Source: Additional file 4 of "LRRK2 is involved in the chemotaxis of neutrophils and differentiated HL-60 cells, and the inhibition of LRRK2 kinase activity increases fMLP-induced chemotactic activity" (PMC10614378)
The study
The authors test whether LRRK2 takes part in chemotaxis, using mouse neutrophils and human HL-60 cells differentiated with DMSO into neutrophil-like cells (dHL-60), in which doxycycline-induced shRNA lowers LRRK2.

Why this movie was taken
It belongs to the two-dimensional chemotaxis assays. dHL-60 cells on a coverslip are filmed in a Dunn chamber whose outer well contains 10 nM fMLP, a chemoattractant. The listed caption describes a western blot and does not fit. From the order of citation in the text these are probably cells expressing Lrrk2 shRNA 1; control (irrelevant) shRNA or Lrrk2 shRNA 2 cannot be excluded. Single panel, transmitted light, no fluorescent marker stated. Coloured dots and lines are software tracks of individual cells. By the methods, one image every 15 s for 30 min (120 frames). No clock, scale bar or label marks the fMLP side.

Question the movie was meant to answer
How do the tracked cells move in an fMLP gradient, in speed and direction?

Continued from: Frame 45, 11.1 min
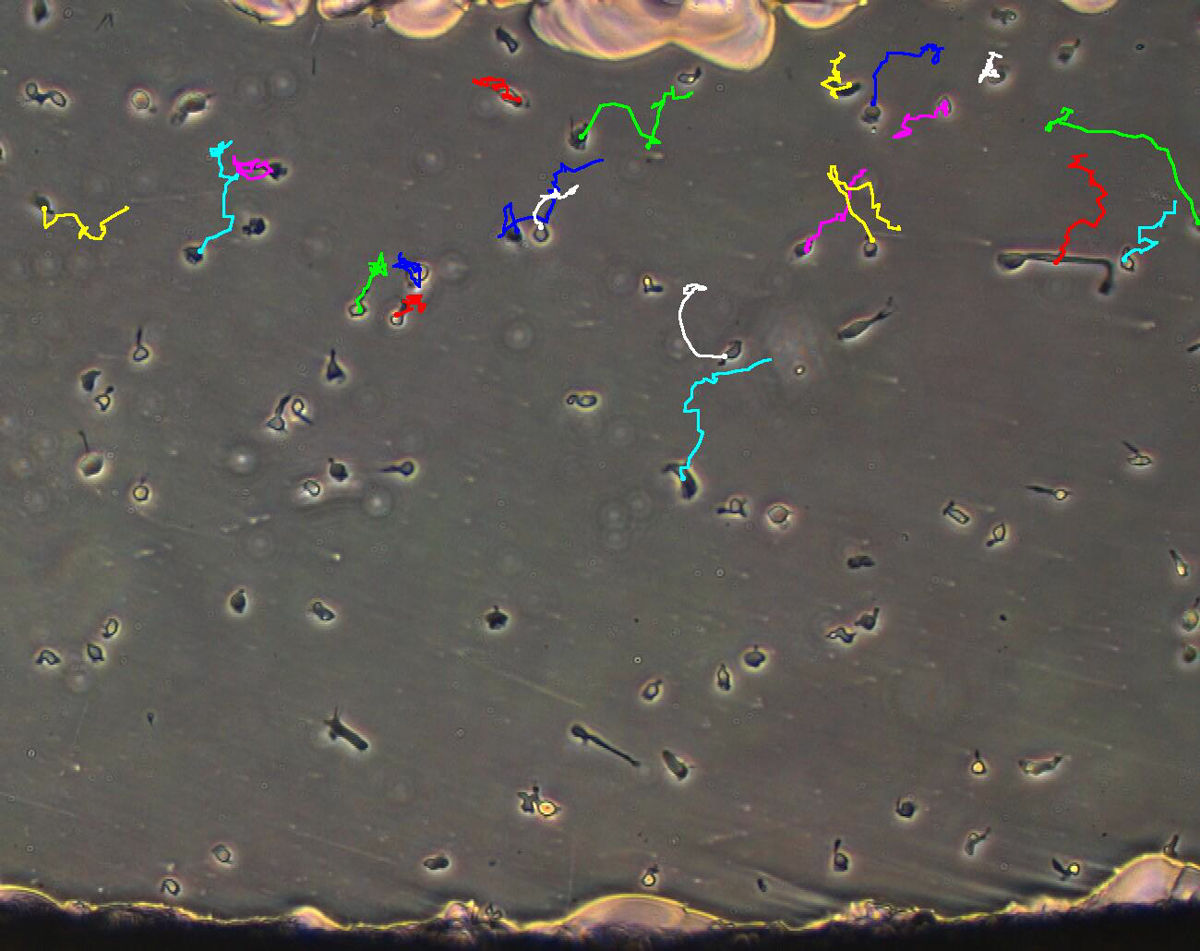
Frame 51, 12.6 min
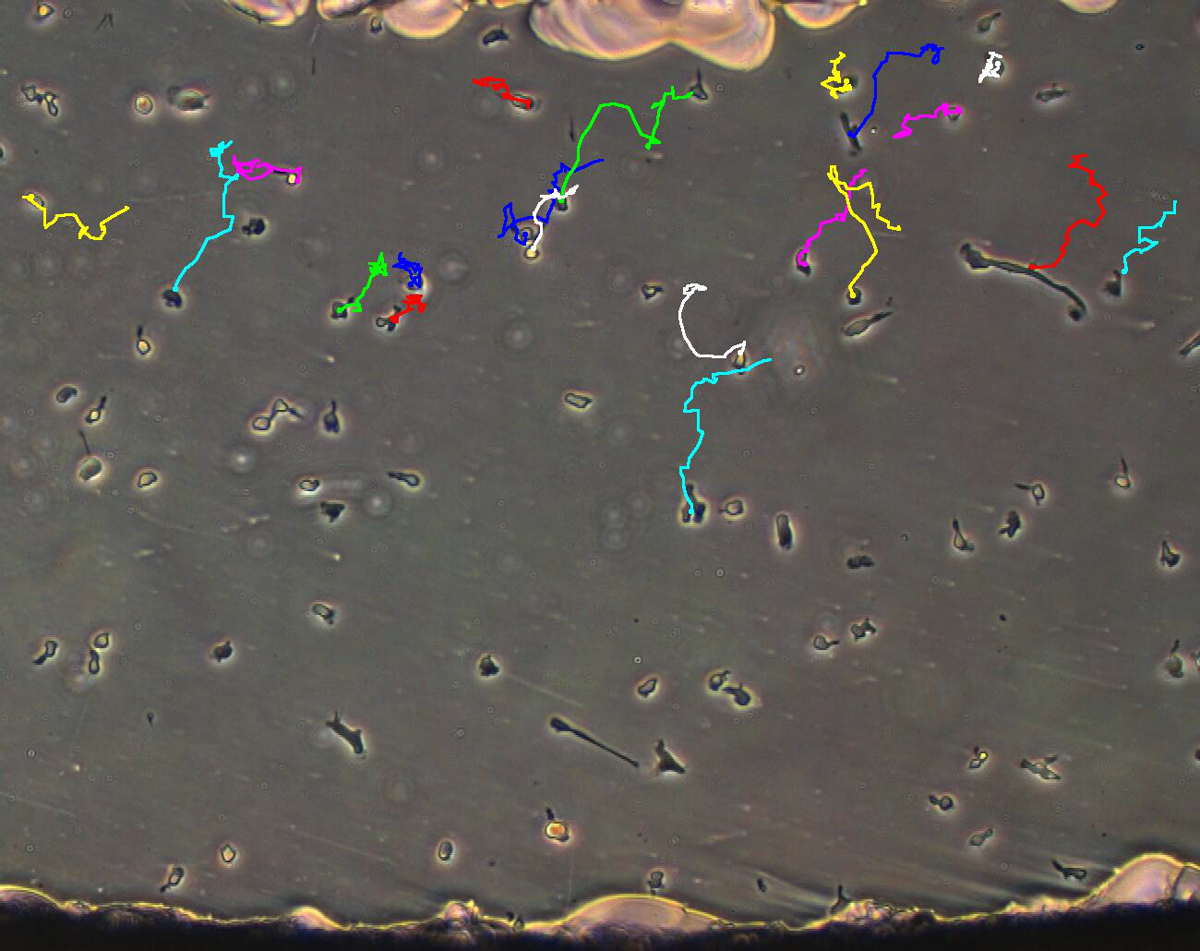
Most of the active tracked cells now advance across the bridge toward the dark border, so the population bias becomes firmer. The cell below the pale border sustains the correction seen earlier, running by more than its own length, while members of both the left and right tracked groups and several untracked cells go the same way. Such separate, parallel paths support chemotaxis, with fMLP probably higher toward that border. The mid-bridge migrator gains nearly a cell length, then its front forks beside an untracked neighbour and it slows; rival protrusions probably compete, though contact could contribute. Some cells still shuffle in place, move sideways or, at the far left, retreat, so front control or gradient response varies.

The strand's broad end creeps sideways and its hooked end toward the dark border until, within the last 15 s, the bend largely opens and the strand straightens, with both ends nearly in place. The bend itself was therefore probably an adhesion; its release let tension take up the slack.

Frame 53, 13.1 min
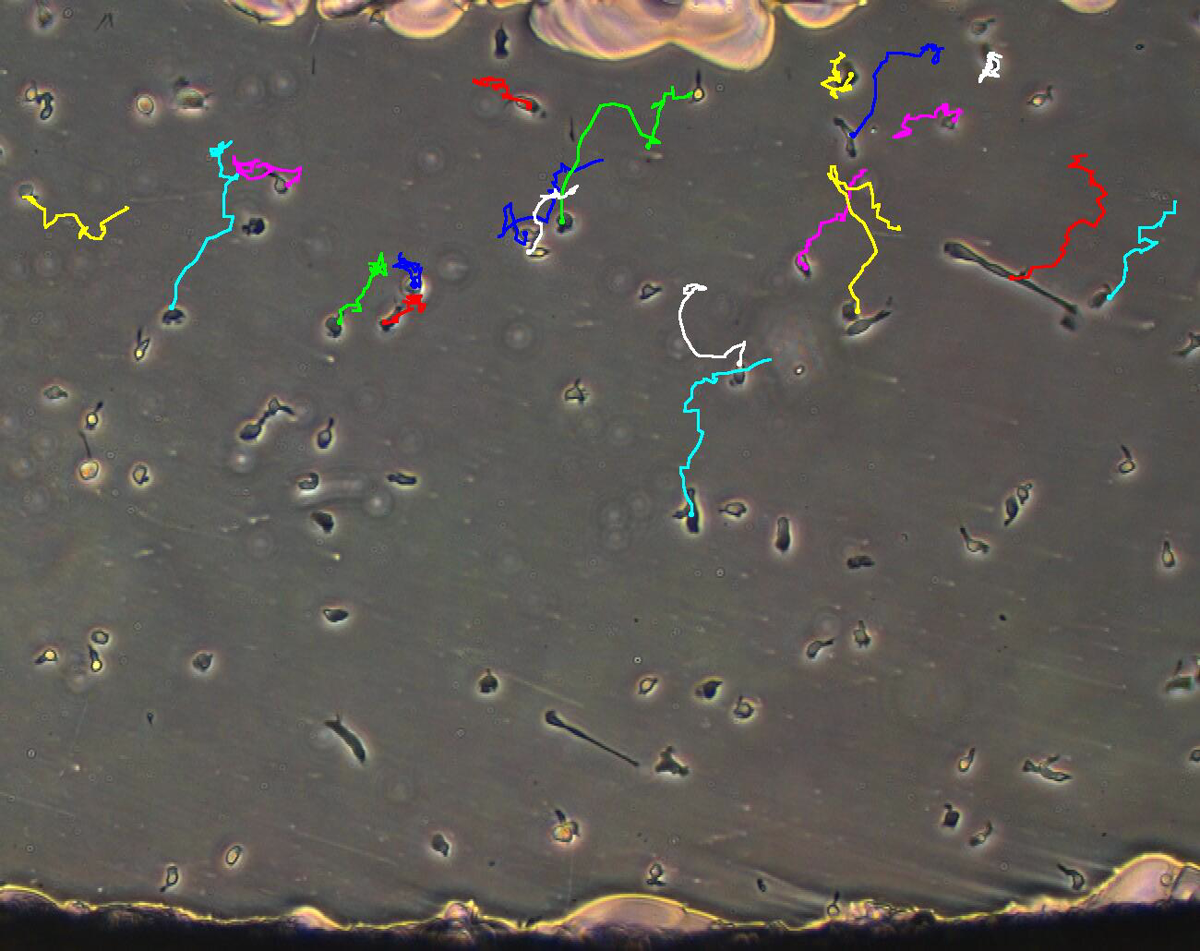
The bias toward the dark border holds, with several tracked cells taking another short step across the bridge. The cell below the pale border keeps running, and the mid-bridge follower, previously drifting sideways, turns that way. This is weak added support for gradient reading, since the step is brief and the far-left cell still retreats. The mid-bridge migrator lengthens but barely advances, so reshaping again outpaces travel.

The strand is now fully straight and shifts sideways: its broad end creeps ahead while its other end moves less. Tension probably still pulls on a partly held rear, with the bend's release not having freed it completely.

Among untracked cells, one pair separates, while two others converge end to end, one moving away from the dark border; chance contact or a local cell signal could explain this. A pronged spindle nearer that border smooths into a crescent, probably by retracting its side protrusions.

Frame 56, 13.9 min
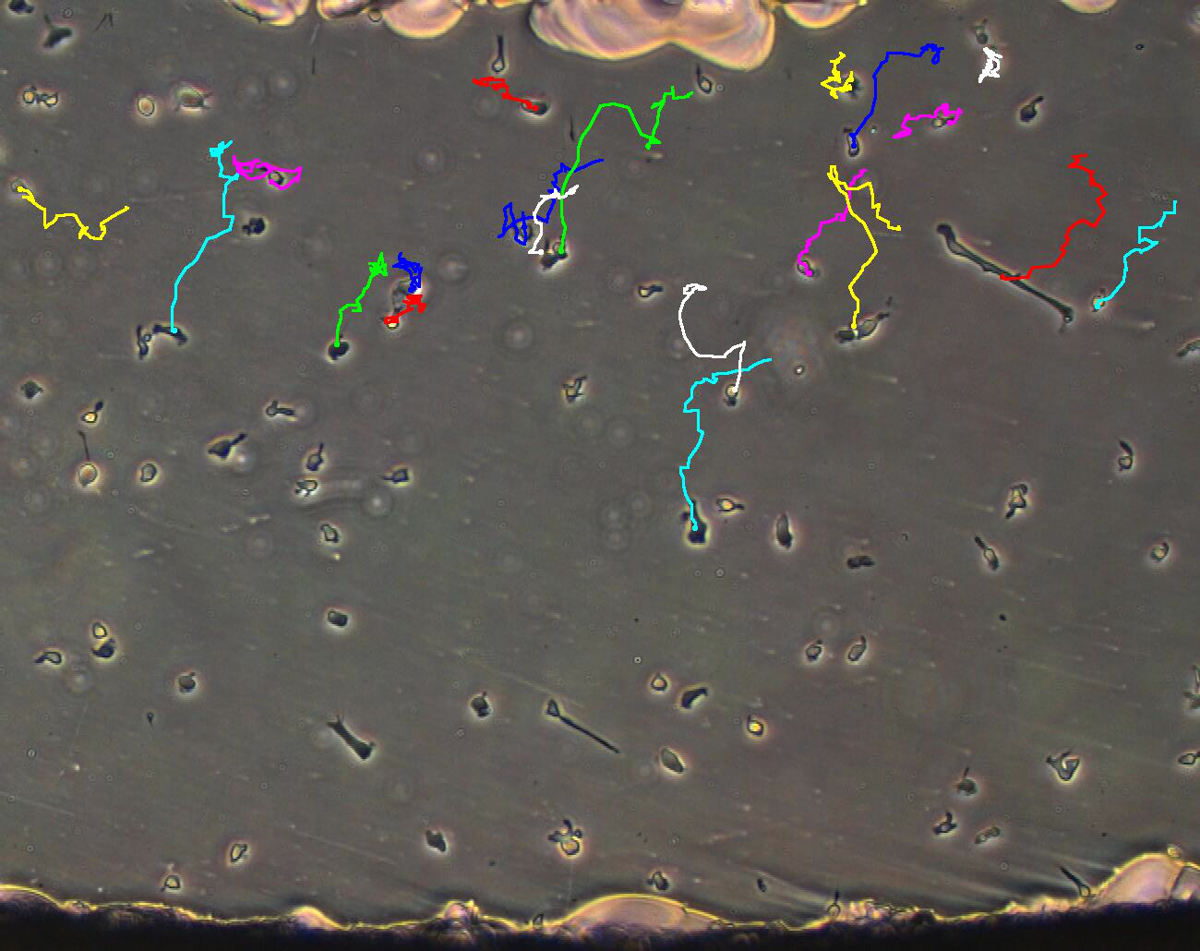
The cells keep converting protrusion into travel toward the dark border, so the bias outlasts another 45 s. The cell below the pale border runs on by about a cell length, the mid-bridge follower holds its new course, and one member of each left and right tracked group steps the same way. The follower's persistence after its turn makes gradient reading somewhat more likely than chance. The mid-bridge migrator still only creeps, and the far-left cell still retreats.

The two untracked cells that had converged end to end part again, one moving obliquely toward the dark border, so their contact was transient and does not suggest lasting attraction.

Near that border, a branched cell spreads several arms, then folds into a compact V with little travel, probably because rival fronts stay unresolved. A long thin cell shortens, mainly in the last 15 s, as its narrow end draws in while its broad end stays nearly in place: probably adhesion release under myosin tension. The tracked strand's broad end swings without freeing the other end.

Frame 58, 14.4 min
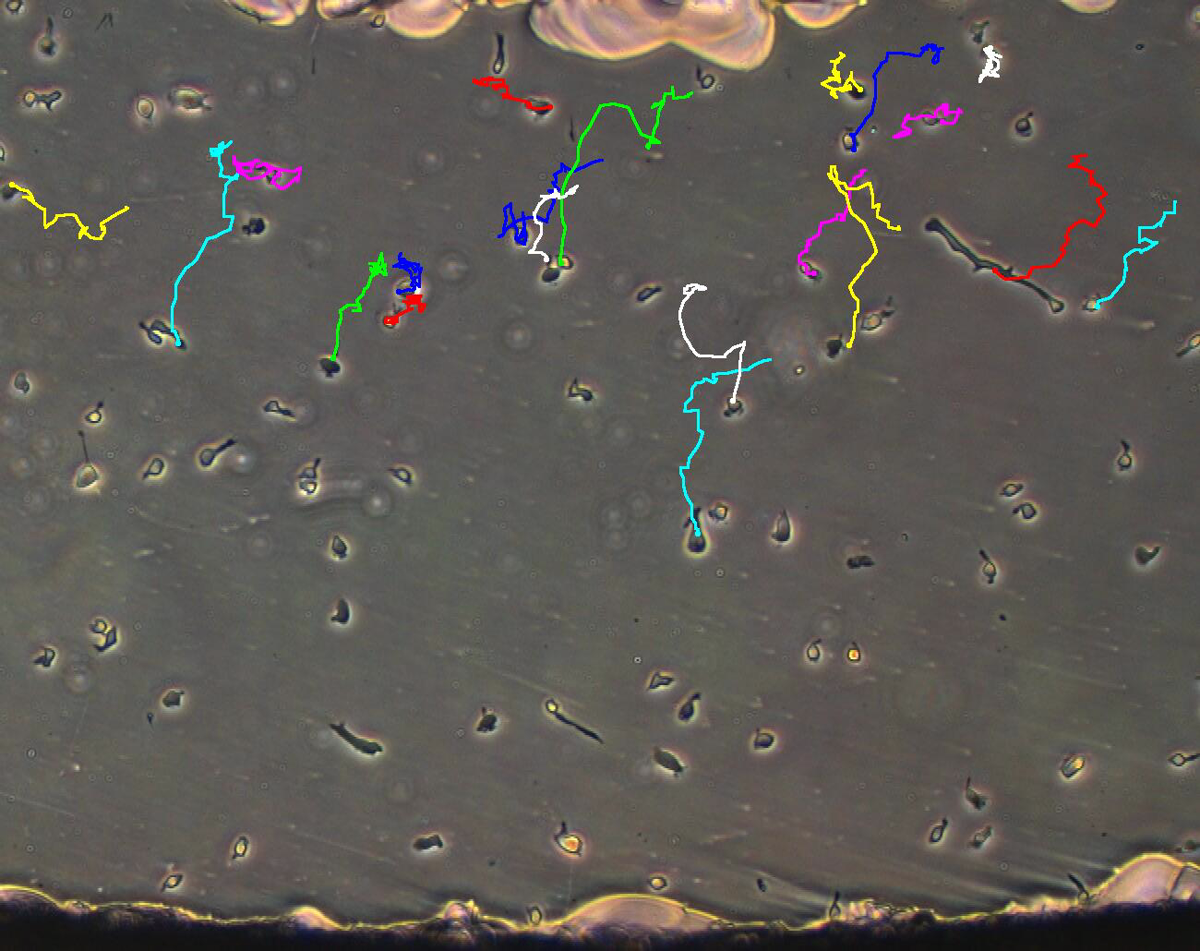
The bias toward the dark border continues for another 30 s. The cell below the pale border, the mid-bridge follower and one member of each left and right tracked group all take a further short step that way, while the far-left cell still moves sideways. The mid-bridge migrator advances only slightly, but it now has a broad body toward the dark border and a narrow tail behind, probably a clearer front and uropod. An untracked tailed cell also leads with its body and trails its tail, but travels mostly sideways, so good polarity does not guarantee gradient alignment.

Both ends of the strand now shift together, sideways and slightly away from the border. Its held rear is therefore probably slipping or releasing, rather than remaining anchored.

The V-shaped untracked cell gathers into one compact body, probably by withdrawing its rival arms under myosin tension. The long thin cell shortens further as its narrow end draws in. Two untracked cells come into contact while a bilobed body elsewhere resolves into two cells, so encounters still appear transient.

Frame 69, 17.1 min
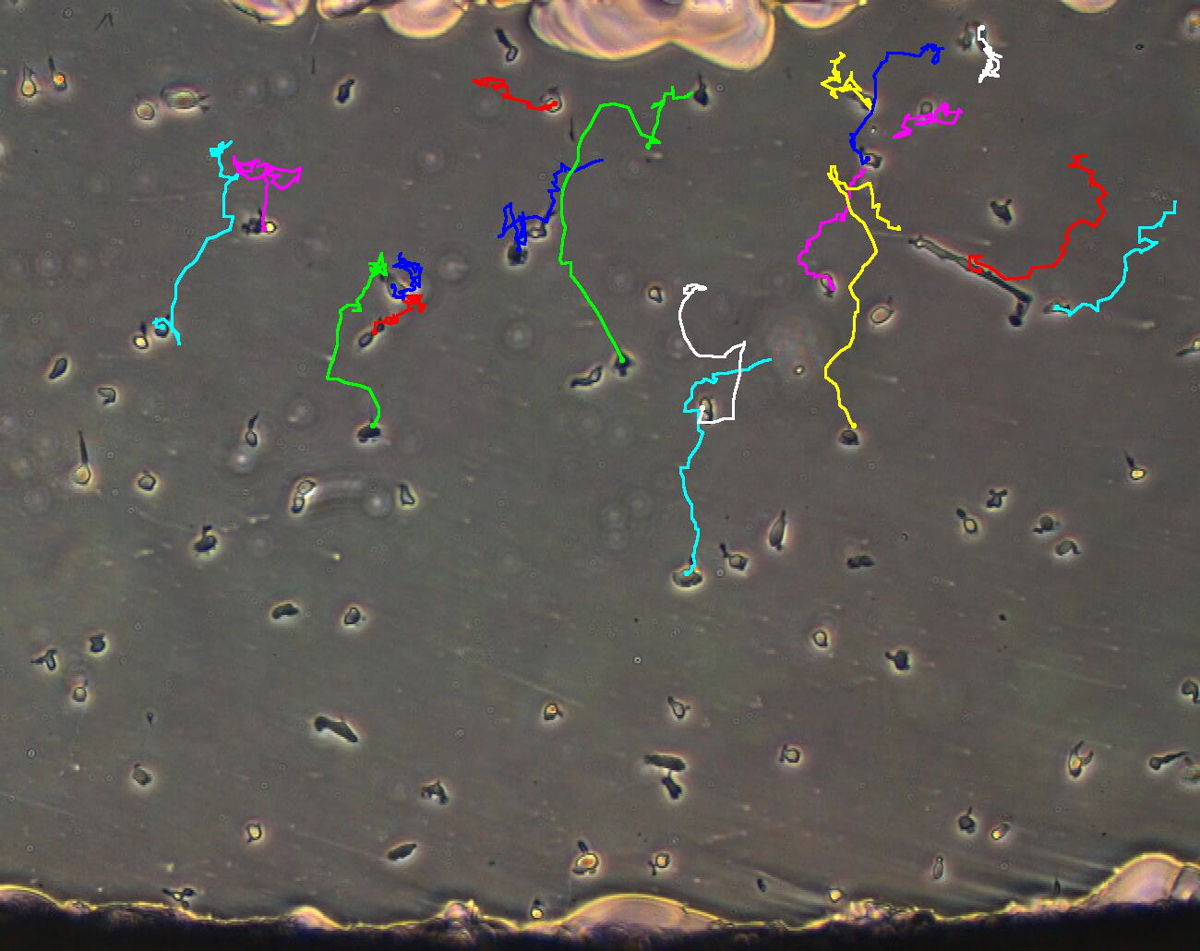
The population keeps its bias toward the dark border, but not every cell shares it. The cell below the pale border makes the longest run, steadily and obliquely that way; one member each of the left and right tracked groups also advances, both after brief sideways turns. Against this, the mid-bridge follower turns sideways and slightly back, so its earlier correction did not last, and a previously advancing left-hand cell stalls and loops.

The mid-bridge migrator slows as it draws in its tail, rounds into a bright body by 16.6 min, then spreads into a broad crescent facing the dark border. Probably myosin contraction released the uropod before actin rebuilt a wide front.

An untracked cell meets a flat, nearly stationary neighbour and emerges on its border-facing side, probably crawling over or under it, so contact need not stop migration. The long thin cell finishes retracting into a compact body. The strand slides sideways with both ends moving, and its trailing end bends again, suggesting slipping or renewed adhesion. Two tracks vanish, so those cells' later behaviour is uncounted.

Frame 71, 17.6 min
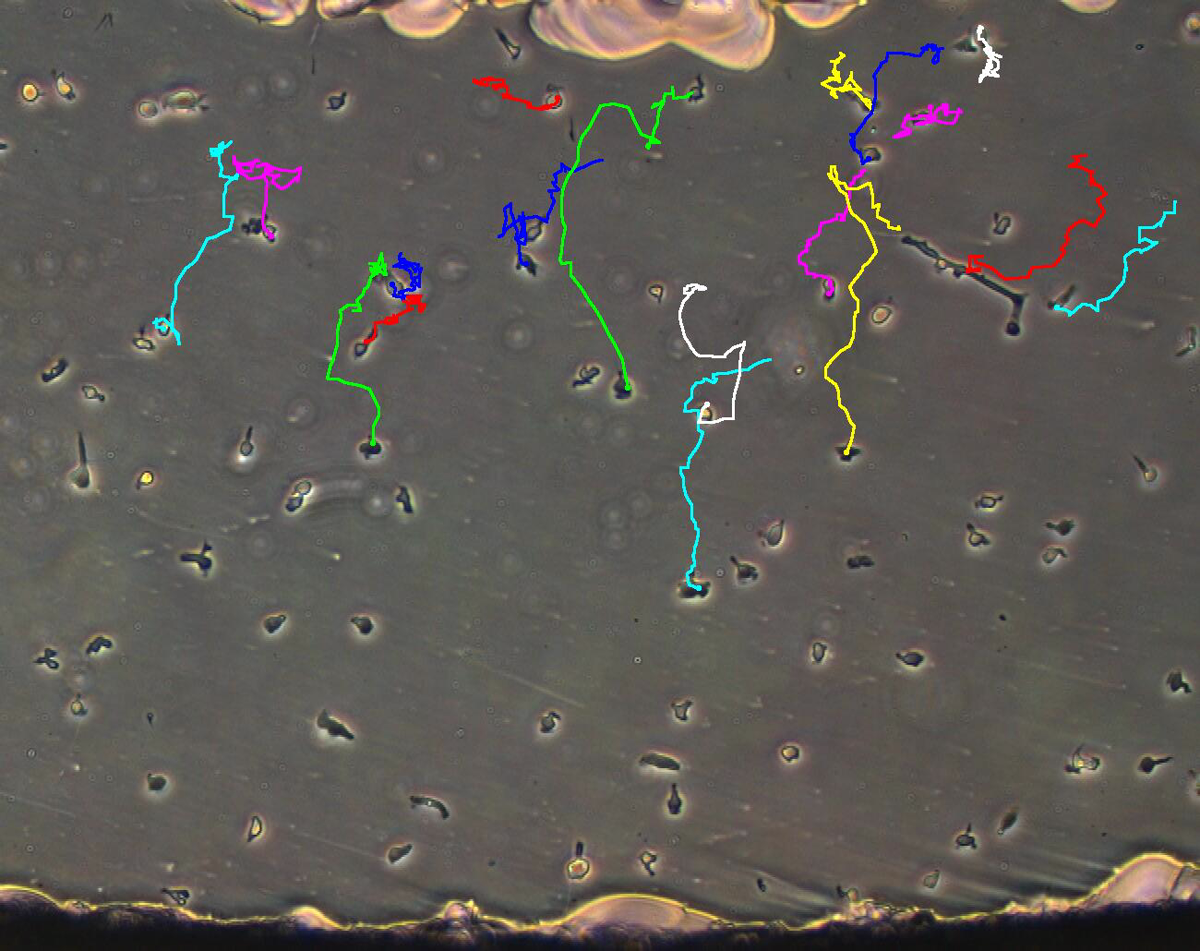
Several well-polarised cells keep running toward the dark border, so the bias continues, although 30 s adds only modest evidence for gradient reading. The cell below the pale border and one member of the right tracked group each advance about a body length, while the left group's runner makes a shorter step. The right-hand runner flattens into a broad shape set across its path, probably a wide actin-driven front.

The mid-bridge migrator starts the same way but then veers sideways as its smooth crescent becomes uneven and lobed. Its broad front has probably split into rival protrusions, so the wide front did not guarantee a steady heading. The mid-bridge follower stays nearly in place, compact and bright.

The untracked cell that had passed its flat neighbour now pulls clear, its body toward the border and a narrow tail behind, while the neighbour barely moves; the contact therefore did not hold it. The strand slides further sideways as its bent trailing end becomes more hooked, favouring renewed partial adhesion over free slipping.

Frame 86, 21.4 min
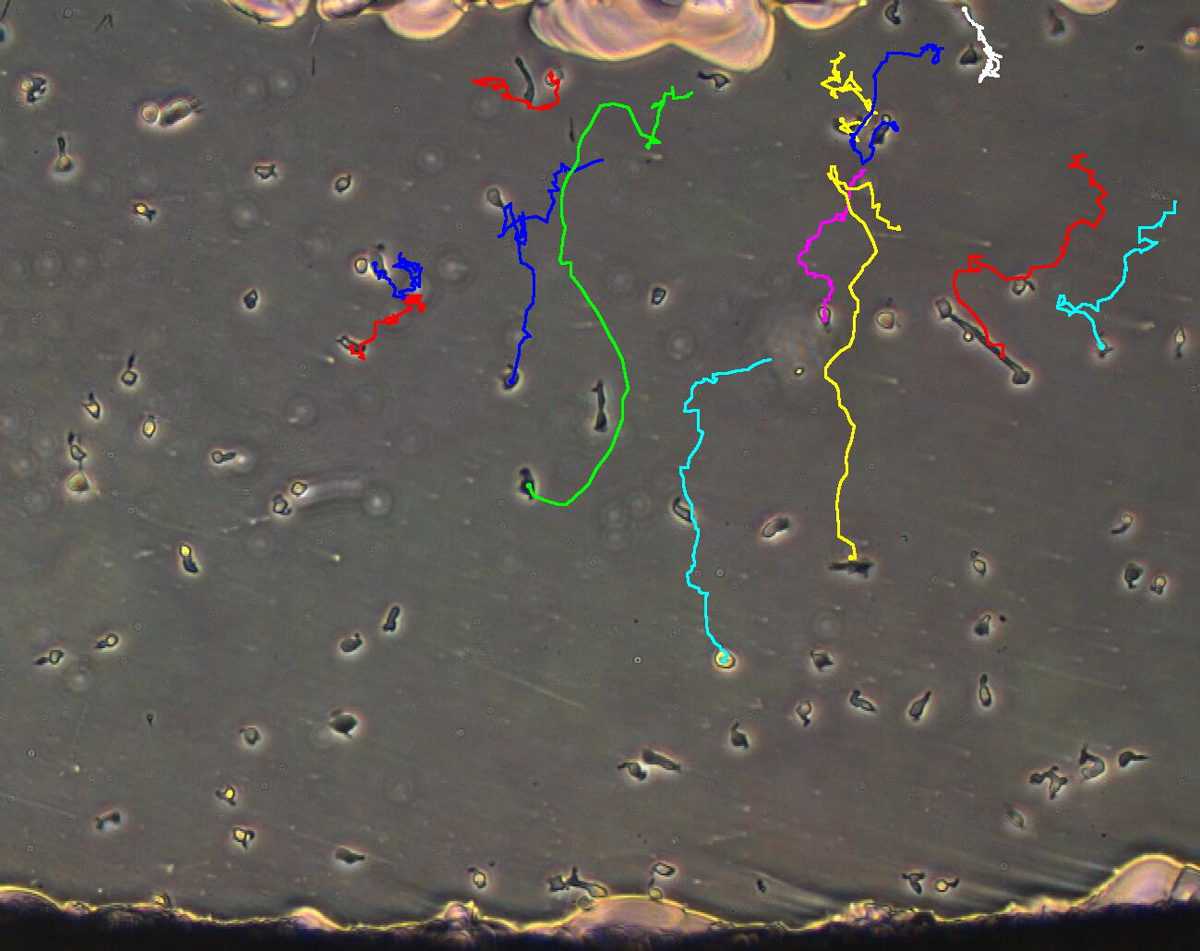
The population still leans toward the dark border, but individual runs prove to be temporary. The cell below the pale border, the best runner so far, goes that way until about 20 min, then swings sideways and finally slightly back, so its steering is not locked to the presumed gradient. The right-group runner is steadier and ends overlapping a flat, dark body that has lain motionless at that spot since the start, probably a dead or very firmly attached cell, or debris. The mid-bridge migrator advances obliquely but slows, then rounds up, probably as contraction outweighs spreading.

New movers partly compensate. A long-shuffling tracked cell left of mid-field leaves its neighbour and runs several body lengths toward the border, compacting midway before resuming; probably one front finally dominated. A cell beside the strand follows after about 20 min. Near the pale border, though, three tracked cells move away.

The strand's hook straightens early, then both ends shift toward the border and the strand shortens, consistent with adhesion release under myosin tension. Five tracks end, so the survivors may not represent the whole population.

